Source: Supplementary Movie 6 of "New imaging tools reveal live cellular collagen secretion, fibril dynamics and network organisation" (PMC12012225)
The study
The authors express type I collagen α2 chain fused to the fluorescent protein mNeonGreen (mNG-Col1α2) in cultured human cells, and use several live microscopy methods to follow it inside and outside the cell.

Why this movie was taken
To watch collagen-containing carriers at the plasma membrane at high time resolution. If the match is right, it shows a transfected HT1080 fibrosarcoma cell under ring TIRF, which excites only about the lowest 200 nm next to the glass. One channel, one panel; the signal is mNG-Col1α2, apparently shown inverted (dark = more signal). Frames every 10 ms; 215 frames. No clock or scale bar is visible in the two frames seen; the paper gives a TIRF pixel size of 48 nm, but any rescaling of this file is unknown.

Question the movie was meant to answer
How does labelled collagen cargo behave near the plasma membrane over time?

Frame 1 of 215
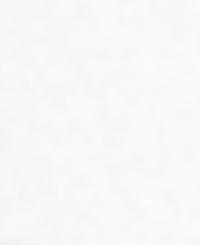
The system is human cells, probably Saos-2 osteosarcoma cells, building extracellular matrix from type I collagen whose α2 chain carries mNeonGreen. The file's place in the paper's movie series matches the movie on collagen fibrils growing along existing fibrils, taken at one frame per 5 minutes, rather than the millisecond recording of carriers at the plasma membrane. The movie therefore covers about 18 hours.

From other work, procollagen folds in the ER into a triple-helical rod about 300 nm long, leaves at TANGO1-organised COPII sites and is carried to the cell surface. Propeptide removal allows the rods to pack into fibrils, although where each propeptide is cut is still debated (PMC8860094). In cultured fibroblasts, fibrils form at the plasma membrane by a process separable from bulk secretion (PMC12595305).

At the start, almost no labelled collagen stands out: the signal is nearly even, with slightly more along one margin, and no particle, fibre or cell outline. Little matrix has yet been deposited here. The faint excess at the margin could be a labelled cell just outside the field or unassembled collagen near it.

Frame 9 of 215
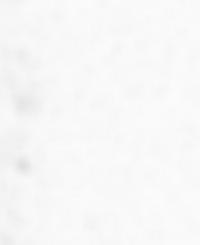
Labelled collagen now appears as a few discrete, short-lived structures, nearly all along the margin that already had slightly more signal. First come vague patches, then an elongated streak at frame 5. A compact spot appears away from the other signal at frame 8 and is gone by frame 9, when two spots, one sharp and one diffuse, stand out elsewhere along that margin. The diffuse signal there has also risen slightly, so a collagen-rich cell or its secretions probably lie just beyond the field, but no cell edge can be drawn.

Each structure lasts less than one 5-minute interval. A motor-driven carrier at about 1 µm/s would cross a field this small within seconds, so carriers inside a cell and loose collagen aggregates outside it would look the same here: isolated snapshots. The spots cannot be linked from frame to frame, and none marks a fixed site where a fibril is starting.

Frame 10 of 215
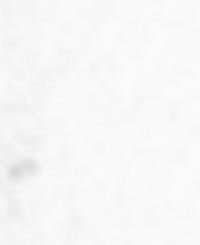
Labelled collagen is again seen where the sharp spot sat 5 minutes ago, now as a two-lobed structure with one lobe on either side of the old position. This is the first signal to appear twice at one place, so something could be holding collagen there: a site on the cell surface, or the earliest piece of a fibril. A pair of loose particles that happen to lie there in this snapshot is equally possible, and one step cannot separate these.

The total signal there has grown, and it lies along one axis as two distinct peaks rather than as an even rod. Meanwhile the diffuse patch farther along the same margin has almost vanished. In 5 minutes it could have drifted away, moved out of focus or dispersed, and the frames do not say which. A lasting fibril should still be at this site in later frames.

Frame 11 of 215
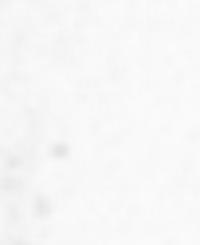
The labelled collagen has not stayed put, so the two-lobed structure was not an anchored fibril. It is gone, leaving at most a weak remnant near its outer lobe, while two separate particles stand out several spot-widths apart, on either side of its old position. A chance overlap of two mobile particles is now the more likely reading.

If the sharpest particles are near the resolution limit (about 0.25-0.3 µm wide), the nearest link is a move of more than half a micrometre in 5 minutes. That is slow for either a carrier or a freely diffusing aggregate, which would usually travel much farther. The present particles are therefore as likely to be new arrivals as the old ones displaced. They still keep to the side of the field with more diffuse signal, which ties them to the neighbouring cell or to collagen it has released.

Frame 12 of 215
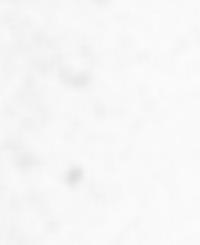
Labelled collagen keeps being replaced instead of accumulating at fixed sites. Neither clear particle of the previous frame holds its place. One compact, slightly elongated particle now lies between and beside their old positions, about two spot-widths (roughly 0.5 µm) from the sharper of the two, and the other particle has gone or shifted to a much fainter spot nearby. Over 5 minutes such a link is too weak to give a speed or a diffusion coefficient.

A broader, curved collagen patch has also appeared well away from this pair, with no spot there before. It could be collagen inside an advancing cell margin, a loose aggregate out of focus, or several particles moving during the exposure. No straight, persistent strand is present, so fibril assembly has not visibly begun in this field.

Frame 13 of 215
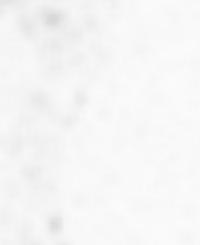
More labelled collagen now lies along this side of the field, both as particles and as a diffuse haze that is starting to spread inward from the margin. The compact particle of the previous frame has vanished, and a similar one stands out about three spot-widths away, where a faint spot already lay. It may have brightened there by gaining collagen or by coming into focus, or it may be the earlier particle after a move of about 0.8 µm, which 5 minutes easily allows. It must hold its place before it counts as an attached assembly site.

Elsewhere the curved patch has given way to several weaker spots, so it may have been several particles blurred together. A broad, strong patch has also appeared farther along the margin with little sign beforehand. The joint rise of particles and haze suggests that a collagen-producing cell is extending toward this area, although secreted collagen spreading from it would look similar.

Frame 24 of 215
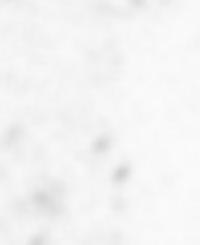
Labelled collagen still visits this area without settling, but its haze and particles have advanced into the field. The candidate attachment fails: the particle that seemed to brighten in place is gone two frames later. Strong compact particles come and go throughout, at new places at frames 14, 18, 20, 21 and 23. At frame 20 a strong round particle and a row of several others appear together, farther from the margin than before, and a frame later the row is gone.

The diffuse signal has meanwhile spread from the margin to about two-thirds of the way across, while the far side stays empty. Particles keep mostly within that spreading zone. This fits a labelled cell moving or spreading over the area, with the particles as its carriers or as aggregates at its surface; a spreading front of secreted collagen is also possible.

Two compact particles and a diffuse patch now stand out. The row at frame 20 hinted at a common track or thin strand, but it did not persist, so no fibril is supported.

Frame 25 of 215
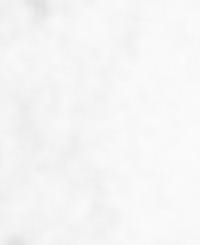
The discrete collagen has almost emptied from this area within 5 minutes. Both compact particles and the diffuse patch are gone, leaving faint mottling, so none of them was anchored matrix. Five minutes is ample for carriers or loose aggregates to move away, discharge or leave the focal plane, and the frames cannot tell which.

The broader haze on this side is only slightly weaker, so the cell or collagen layer behind it has not withdrawn and the illumination has not failed. Patches of collagen are newly visible at two opposite ends of the field, near the same margin. The turnover continues to favour mobile collagen over fibres held at a substrate.

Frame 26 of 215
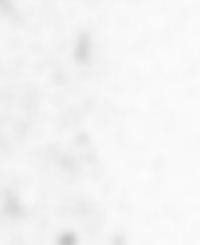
Mobile collagen is back one frame after it nearly emptied, so that gap was ordinary turnover rather than bleaching or a used-up supply. An elongated particle, about twice as long as wide, stands out where almost nothing lay before, and compact particles and a diffuse patch appear toward the opposite end. Both patches of the previous frame have left their places.

The elongated particle could be a tubular carrier, two overlapping particles, a short fibril fragment, or one object that moved during the exposure. Other signals are round, so a shared optical stretch is less likely.

A short, faint, straight trace also touches one corner. It differs from the particles in lying as a line that runs out of the field, as a fibril growing in from outside would, but it must persist to be one. The far side of the field stays nearly empty, so mobile collagen still keeps to the zone with diffuse signal.

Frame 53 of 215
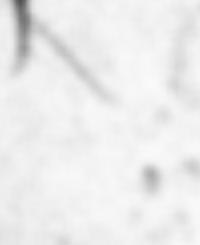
Collagen is now building lasting fibrils outside the cell. The faint straight trace at the corner persists in every frame, becomes a fork by about frame 34 and keeps growing. Its stronger arm lengthens until about frame 44, then stops extending; its thinner branch keeps advancing along one line, roughly doubling in length between frames 39 and 53. Both arms also gain signal behind their tips, so collagen is added to existing fibril as well as at the end. Sliding of a ready-made fibril could contribute.

Using the sharpest particles as a rough 0.25-0.3 µm ruler, the branch gains a little over 1 µm in these 70 minutes, or about 1 µm per hour. The arms look only about as wide as a particle, so rising signal reports added collagen, not a measurable diameter.

In a purified system, fibril ends nucleate new axial growth and the sides also accrete collagen (PMC2887488), which fits this pattern. Transient particles, including a strong one at frame 35, still come and go, but none is seen joining a fibril.

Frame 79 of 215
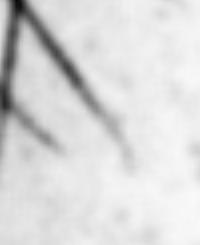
New collagen is growing along fibrils that already exist. The thick arm had only paused: from frame 60 a thin extension shoots from its tip and nearly triples the visible arm within about five frames, roughly 6 µm per hour on the particle-width ruler. The thin diagonal fibril advances until about frame 70 and then nearly stalls.

From frame 68 a much stronger signal sets off from the fork and travels down the diagonal fibril as a sharp front, covering more than half its length by frame 79 at about 2 µm per hour. Uniform accretion along the sides would raise the whole length together. A moving front instead suggests a second fibril growing along the first and using it as a track, though a directional wave of coating is not excluded.

A side branch also emerges from a collagen-rich node on the other arm, a bud at frame 70 and a clear fibril by frame 79. The fork recedes while the node stays nearly still, so the two arms may be unzipping. The diagonal bows and straightens, which suggests a pull from a cell.

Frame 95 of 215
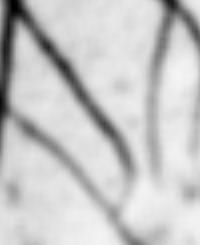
Collagen fibrils are now meeting and joining into a network. The side branch advances rapidly from frame 76, roughly doubling in length between frames 79 and 82 and running out of the field by frame 85, about 4 µm per hour; its signal then rises along its length. On the diagonal, the strong front completes its run to near the old tip by about frame 87, so the second layer of collagen stops where the first fibril ended.

From frame 85-86 a faint extension leaves that tip, bending toward the side branch, and by frame 90 a thin bridge joins them. The bridge persists to frame 95, so passing material is unlikely, though one fibril could simply cross over the other.

A second forked fibril enters from the far corner. Its inner branch emerges around frame 87 and lengthens quickly, weakest toward the tip, again a thin leading fibril with stronger collagen behind.

The first fork and node keep nearly the same spacing. The bends suggest guidance by substrate, cell or tension; the diffuse signal is uneven around the fibrils, but no clear cell edge can be drawn.

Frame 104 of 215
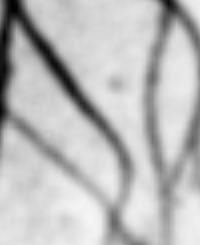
The collagen fibres are locking into a mesh. The bridge has gained signal along its length, and its junction with the side branch has become a collagen-rich node. The side branch now runs straighter up to that node and kinks there, as expected if the two fibres are bonded and under tension. A mere crossing, which I left open earlier, is now less likely. A short new spur also leaves the node, first seen around frame 101.

At the second fork, the inner branch sends out a faint extension by frame 99 that leaves the field and then fills in. The outer branch's tip lingers until about frame 101, then a thin connection reaches the inner branch by frame 103, and the two continue as one trunk. The inner branch has shifted toward its partner, so lateral zippering of fibrils may help close the loop.

One collagen spot keeps reappearing between the fibres, so it may be loosely tethered. A lump on the diagonal fibre at frame 103 is gone by frame 104, leaving no evidence of stable incorporation.

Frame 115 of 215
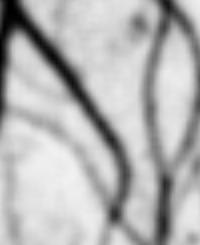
The collagen mesh is being remodelled mechanically: its junctions hold while one of its strands is bent. From frame 106 the side branch bows toward the diagonal fibril, first near the bridge junction and by frame 113 along most of its length, yet both ends stay nearly fixed. Its signal falls by about a quarter around frame 108 as its path lengthens, which suits stretching, although slackening or tilting out of focus is also possible.

At the same time the diffuse signal clears on the side the branch is leaving, while it stays high between the fibrils. The strand therefore lies along a boundary in the haze, probably the edge of a labelled cell that is shifting and carrying the strand with it. Osteoblast-lineage cells in culture repeatedly stretch and distort single collagen fibrils as they move (PMC6759523).

Collagen keeps accumulating elsewhere. The bridge and its node gain signal, the first fork fills in at its crotch, and the trunk below the second fork becomes one of the stronger fibrils. Faint new strands persist on both sides of the diagonal and below the first node. The possibly tethered spot held until about frame 110, then moved off and was lost.

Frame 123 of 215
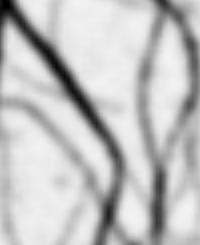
The collagen mesh is extending beyond its junctions: collagen fills the once-faint spur below the bridge node, turning it into a strong strand by about frame 119. The bridge and spur now run through the node as one fibre, so the spur probably began as a thin fibril that later collagen coated. The node lengthens along this axis, and the side branch now meets it slightly higher, as local zippering would produce.

Finer links also persist, one from the side branch away from the bridge and another between the diagonal fibre's bend and the second fork's trunk. From frame 120, a faint strand appears across the diagonal fibre, in line with an older one, so it may be one fibril passing over or under it.

The diagonal fibre develops a shallow kink where a fine strand meets it, perhaps from tension, though local accretion could contribute. The side branch straightens along its lower half but bends more sharply near its origin, favouring changing pull over simple slackening. Most of the mesh shifts together, either substrate or stage drift.

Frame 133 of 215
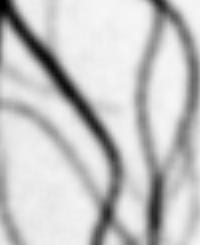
The collagen mesh now loses its surrounding collagen and rearranges by bundling. Between frames 122 and 124 the diffuse haze falls to about a third, and almost no mobile particle is seen up to frame 133. The fibrils keep their signal and sharpness, so focus and illumination are intact. Haze and particles therefore belong together and are separate from the matrix: probably a labelled cell has moved off, carrying its carriers or surface aggregates, though washing away of loose collagen would look similar.

The fine strand joining the side branch does not simply break. In an overlapping view of the same recording, it first zips from below onto a neighbouring thin strand, frames 123-130. Its upper end then lets go of the side branch, and it swings across to lie along the neighbour, whose signal rises by frame 133. The kink at its old attachment smooths out, so it had probably been under tension.

At the second fork, the outer branch draws against a faint neighbour and shares a stretch with it from about frame 128, again as zippering would. The haze creeps up slightly from frame 130, strongest toward the lost link.

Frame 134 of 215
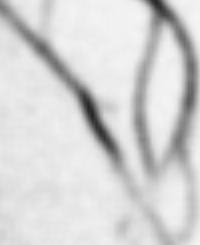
Part of the collagen mesh has been removed within one 5-minute interval, most likely because a tensioned part was torn loose by a cell. The side branch, the bridge with its node, the other arm of the first fork and the strong trunk below the second fork are all gone, whereas the second fork's two arms and a fine outer strand stay almost in place. Those survivors are as sharp and nearly as strong as before, so neither bleaching nor a focus change explains the loss. Digestion should thin fibrils more gradually than this.

Near its origin the diagonal fibril loses about half its signal and straightens, but it keeps a short, collagen-rich stretch at mid-length, as if a bundled partner had been stripped away or had recoiled there. Beyond it, the fibril runs on as a thin strand roughly along the fine link once seen to the trunk. A small spot near the lost node may be a remnant.

The diffuse signal keeps rising, most on the side where strands were lost, so a labelled cell or protrusion may be returning there. Thickness did not decide which strands survived; attachment and load probably mattered more.

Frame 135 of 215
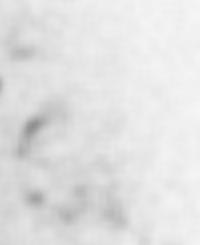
The rest of the collagen mesh disappears within the next 5 minutes. Every fibril, including the two arms and the collagen-rich stretch that survived the last change, is gone, with no severed end in view. In the same frame the diffuse signal jumps on the side where strands were first lost, and compact, blurred collagen structures appear within it: a curved one with a denser middle, one particle and several faint patches.

The haze had been creeping up for several frames, and it now rises where the loss began, so the simplest reading is that a labelled cell has moved into the area and pulled or swept the mesh away. The curved structure could be a recoiled fragment or collagen in that cell. Digestion would have to be very fast and should leave thinning fibrils.

A focus jump or a shift of the field cannot be excluded, because nothing fixed remains to check against. A simple restart of the recording is less likely, since the background is continuous with the preceding frames rather than reset to its starting level.

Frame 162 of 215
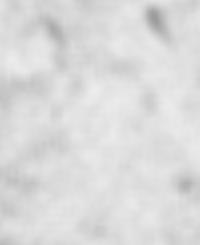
Labelled collagen again passes through this area as loose material, with no fibril taking hold. Strong, irregular collagen patches appear at new places in frames 136-138 and are gone by frame 139, as a mesh fragment being cleared or collagen inside a moving cell would be. The field is then almost empty until about frame 146. Particles and patches return from about frame 147, at first mostly near the margin with more haze, and by frame 162 a tapered particle and a curved streak stand out near one end. None keeps its place from frame to frame, so neither attachment nor assembly is supported.

The diffuse signal about doubles between frames 145 and 162 and spreads to the side that was nearly empty. Particles return as it rises, as they did early in the movie, so a labelled cell is probably extending over the field again; accumulating secreted collagen is also possible.

The tapered particle and streak lie along similar axes, but another particle is round, so smearing of the whole field is unlikely. They may be short collagen aggregates or fibril pieces.

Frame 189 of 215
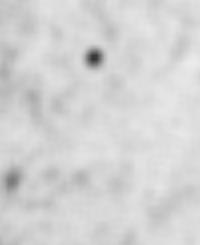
Labelled collagen still visits this area as loose material, and no fibril takes hold. The tapered particle and streak are gone by frame 167. At frame 175 a bent structure with a faint arm looks like a candidate short fibril, but by frame 180 it is lost, whereas the earlier fork persisted and lengthened.

The new feature is a much stronger, rounder particle present in every frame from 185 to 189. Its nearly constant size and signal suggest one object, yet its moves between frames range from half a spot-width to about seven, or roughly 0.1-2 µm in 5 minutes, in changing directions. A free aggregate should have left so small a field in that time, so if it is one object it must be held near a cell or inside one. Dense secreted aggregate and cargo-rich carrier both fit. Similar particles replacing one another cannot be excluded.

The diffuse signal levels off from about frame 160 and rises only slightly at the end, so unassembled collagen is not steadily building up.

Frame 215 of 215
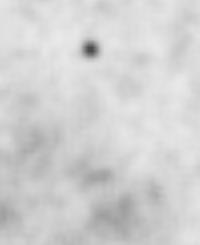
One compact, collagen-rich particle of nearly constant size and signal is followed to the end of the movie, mobile but confined. It jumps by about 1.5 spot-widths in a typical 5-minute step, in changing directions. Around frames 196-198 it makes one long excursion: a smeared, two-lobed signal at frame 196 lies between its old and new places, as an object moving during the exposure would give, and it then sits about nine spot-widths away. It returns most of the way by frame 199, holds within a fraction of a spot-width for three frames, about 10 minutes, and moves on; from frame 212 its steps are less than one spot-width.

Alternating jumps and pauses within one region, over two hours, argue against free diffusion and against steady microtubule transport. They fit a particle attached to or inside a cell, such as a dense aggregate held at the surface or an intact carrier or lysosome-like compartment. Its constant signal shows no discharge of cargo and no growth.

Broad, blurred collagen patches strengthen away from it by frames 211-215, but no fibril forms, so the mesh does not regrow here.

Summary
Cells secrete type I procollagen, which assembles into fibrils outside. This is one of the paper's extracellular collagen movies, probably of Saos-2 cells, at one frame per 5 minutes for about 18 hours; it is not the millisecond membrane recording. In frames 1-25, mNG-Col1α2 appears only as haze and mobile particles spreading in from one side. A faint fibril enters at frame 26 and forks by about frame 34. Its thin branch advances at about 1 µm per hour until about frame 70. From frame 68 a much stronger front travels down that same fibril, and a side branch leaves a collagen-rich node. A bridge links the fibrils by frame 90, and a second fork closes into a loop by frame 103. From frame 106 a strand is bowed as the haze clears beside it.

At frames 122-124 haze and particles almost vanish while the fibrils stay sharp. In frames 123-133 a fine link zips onto a neighbour, lets go of the side branch and bundles. Part of the mesh is gone at frame 134 and the rest at frame 135, as haze returns. Only loose material follows, including a confined particle from frame 185 to the end.

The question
The movie does not answer how cargo behaves at the membrane. At 5 minutes per frame, docking and fusion would fall between frames, so their absence means nothing, and no membrane is marked. It does show how collagen behaves once outside: fibrils extend from their tips, new collagen grows along existing fibrils as a directional front, and fibrils meet, form collagen-rich nodes, zip together and are moved. The mobile particles appear and disappear with the haze, so most are probably cell-associated, but carriers and surface aggregates cannot be told apart.

Speeds rest on taking a sharp particle as 0.25-0.3 µm wide, since there is no scale bar. The rise in fibril signal reports collagen content, not thickness, because widths are near the resolution limit.

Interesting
1. A thin fibril grows first, then a stronger front sweeps along it from the fork to near the old tip (frames 68-87). This favours a second fibril using the first as a track over even accretion along the sides. I am fairly confident of the front, less of the mechanism. Two-colour pulse-chase labelling with correlative electron microscopy would separate a second fibril from a coating.

2. The mesh seems to carry load from cells. A strand bows as the haze beside it clears (frames 106-113), a link snaps across to its neighbour (frames 130-133), and the mesh is lost as haze returns (frames 133-135). In osteoblast-lineage cultures, cell motion stretches and distorts fibrils (PMC6759523). I am moderately confident, since no cell is labelled and a focus or field shift at frame 135 cannot be excluded. A membrane dye, laser-cutting of single links, and comparing myosin with matrix protease inhibition would test it.

3. Fibrils keep their signal when haze and particles vanish at frames 122-124, and no particle is seen joining a fibril. Growth may use soluble collagen or assemblies too small to see. Confidence is low because 5-minute frames could miss brief additions. Faster imaging with photoconvertible collagen would help.

